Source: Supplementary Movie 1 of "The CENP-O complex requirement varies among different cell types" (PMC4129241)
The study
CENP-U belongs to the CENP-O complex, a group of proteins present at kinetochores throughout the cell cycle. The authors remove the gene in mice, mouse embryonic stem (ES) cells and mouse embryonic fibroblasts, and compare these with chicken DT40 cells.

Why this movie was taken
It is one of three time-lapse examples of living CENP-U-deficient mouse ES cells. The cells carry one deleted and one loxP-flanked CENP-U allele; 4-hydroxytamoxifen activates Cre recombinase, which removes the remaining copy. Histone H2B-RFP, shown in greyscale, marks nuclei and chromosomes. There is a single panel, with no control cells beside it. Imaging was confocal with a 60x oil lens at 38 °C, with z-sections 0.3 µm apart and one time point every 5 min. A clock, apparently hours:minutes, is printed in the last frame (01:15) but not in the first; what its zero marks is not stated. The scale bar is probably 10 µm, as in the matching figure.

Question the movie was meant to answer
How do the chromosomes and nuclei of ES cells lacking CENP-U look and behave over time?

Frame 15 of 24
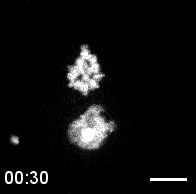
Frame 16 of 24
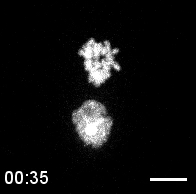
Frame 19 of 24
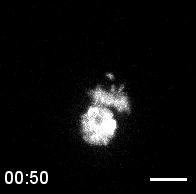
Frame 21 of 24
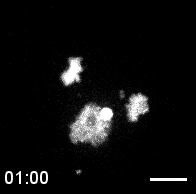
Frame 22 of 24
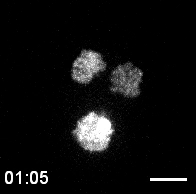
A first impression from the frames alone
Sisters separate within one 5 min interval of a chromatin piece lying off the plate. At 00:50 a piece about 2 µm long lies about 6 µm from the band midline, and at 00:55 two chromatid sets are already apart. The cell had spent about 45 min gathering its chromosomes, so the checkpoint was probably active, yet anaphase followed almost at once. The piece could be a polar chromosome whose attachment satisfied the checkpoint, an acentric fragment that cannot signal, a chromosome that congressed in the last minutes, or part of an anaphase that had already begun. In other work, human cells depleted of the related CENP-Q keep chromosomes near the poles and some divide with them unaligned. Without a control this cannot be assigned to CENP-U loss.

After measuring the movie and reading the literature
Stray chromosome piece just before chromosomes separate
In one mouse stem cell lacking the kinetochore protein CENP-U, a small piece of chromatin lies about 6 micrometres off the chromosome band, and in the next picture, 5 minutes later, the chromosomes are already moving apart; the source paper itself marks this piece with an arrow.

What cannot be tested comes first. There are no raw z-stacks, no centromere or Mad2 marker, no faster imaging and no undeleted control cells. Attachment, checkpoint state and the role of CENP-U in this event therefore stay open.

The observation holds. In movie 1, frame 19, a chromatin piece of 3.1 µm2 lies 6.2 µm from the midline of the plate-like band and is separate at every threshold tried. One frame later two chromosome sets are apart, with a midzone body and a trailing arm; then a small faint piece lies near one set.

Counted over the three filmed mitoses, 2 of 3 enter anaphase one frame after a separate off-plate piece. Movie 2 has one clear and one weaker piece about 5 µm off the midline. Movie 3 has a piece 5.5 µm off two frames before anaphase, but in the last frame the separate spot is probably a drifting particle. The authors chose these cells as examples, so this is no frequency.

Several results weaken the first reader's story. No separate piece appears in the nine preceding frames of movie 1 at thresholds of 25 or more, so a chromosome stranded throughout the delay is not seen. The chromatin jumped 12 µm just before frame 19 and its displayed signal dropped. The stack is only about 4-7 µm deep. Frame 19 may thus be a partly imaged early anaphase. I first counted soft edges as support, but a visible loss of signal in movie 3 shows no softening, so I drop that argument. The overlap with the neighbour also makes the signal loss approximate.

The source paper already contains the event. Fig. 4A(a) prints these frames with arrows on the piece, the midzone body and the late fragment; Fig. 4A(b) does the same for movie 2. The text reports prolonged mitosis, lagging in just over 40% of anaphases, and a weak response to nocodazole, while allowing other explanations. The nearest other paper, on human CENP-Q, has the same kind of outcome: 19% of cells entering anaphase within 114 min had not congressed all chromosomes.

My reading is an ordinary misaligned-then-lagging division, about 50%, with partly imaged early anaphase at about 25%, last-minute congression 12%, a particle 8% and an acentric fragment 5%. That an off-plate chromosome silenced a working checkpoint is not excluded, but nothing here supports it directly.

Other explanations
(1) Frame 19 already early anaphase, partly outside the stack or hidden by the neighbour, so that the piece is not an unaligned chromosome: about 25%. For: reduced band signal, sudden displacement, no piece in earlier frames, fingers on the piece's side. An apparent loss of this kind occurs in movie 3: the lower daughter goes from 75.8k to 11.7k above threshold in one frame, with large nuclei back next frame. Against: the band looks single, frame 20 still looks like early separation. Edge softness does not help: 0.219 in the frame-19 band against 0.26-0.31, but the neighbour is low too (0.189, usual range 0.185-0.239) and the visible movie 3 loss gave no softening (0.229 against 0.225).
(2) Last-minute congression, all chromosomes aligned within the 5 min: about 12%. For: in cancer lines late-aligning chromosomes lag more often after a shortened metaphase; movie 3 loses its off-plate piece between frames 13 and 14. Not testable at 5 min.
(3) Floating particle: about 8%. For: frames 4, 15 and 21 contain free particles, one 3 µm2 particle wanders near the plate in movie 3, and the piece appears in one frame only. Against: expected number within 6 µm of the band 0.013-0.017 per frame, assuming random positions and calculated after the fact.
(4) Acentric fragment: about 5%; the size fits, no marker.

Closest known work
PMC4129241 (source, opened): the same cell, frames and pieces, arrowed, and a weak checkpoint proposed. Left as new: nothing about the event; only the measured distances and the caution about frame 19. PMC4282051 (opened), nearest other paper: CENP-Q-depleted HeLa keep chromosomes near the poles; only 26% enter anaphase within 96 min, and 19% of those entering anaphase within 114 min had not congressed all chromosomes. Same complex and similar outcome; differs in human cells, siRNA, tubulin marker and controls. PMC6359495 (opened): late-aligning chromosomes lag more often after a shortened metaphase in cancer lines; no CENP-U loss. PMC10965688 (opened): inefficient checkpoint in mouse zygotes and 2-cell embryos; not ES cells. PMC7618924 (not opened, abstract only): misalignment and lagging in late human preimplantation embryos.

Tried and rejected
Edge softness as evidence of lost focus in frame 19: dropped, because the movie 3 case shows no softening and the frame-19 neighbour is low as well. Movie 3 as a repeat in the frame before anaphase: rejected. A chromosome stranded for the whole delay in movie 1: not supported, 0 of 9 preceding frames at thresholds of 25 or more. Particle as the main explanation: chance expectation 0.013-0.017 per frame. Pixel noise: 6 of 6 thresholds. Tracking from frame 18 to 21: not possible, moves of 5.6-12.2 µm and no z-stacks. Absolute brightness over time: rejected, per-frame scaling likely. Splicing: no sign; from frame 9 the clock runs without gaps and pictures differ. Six literature searches found no separate count for CENP-U-null ES cells, which does not prove there is none.

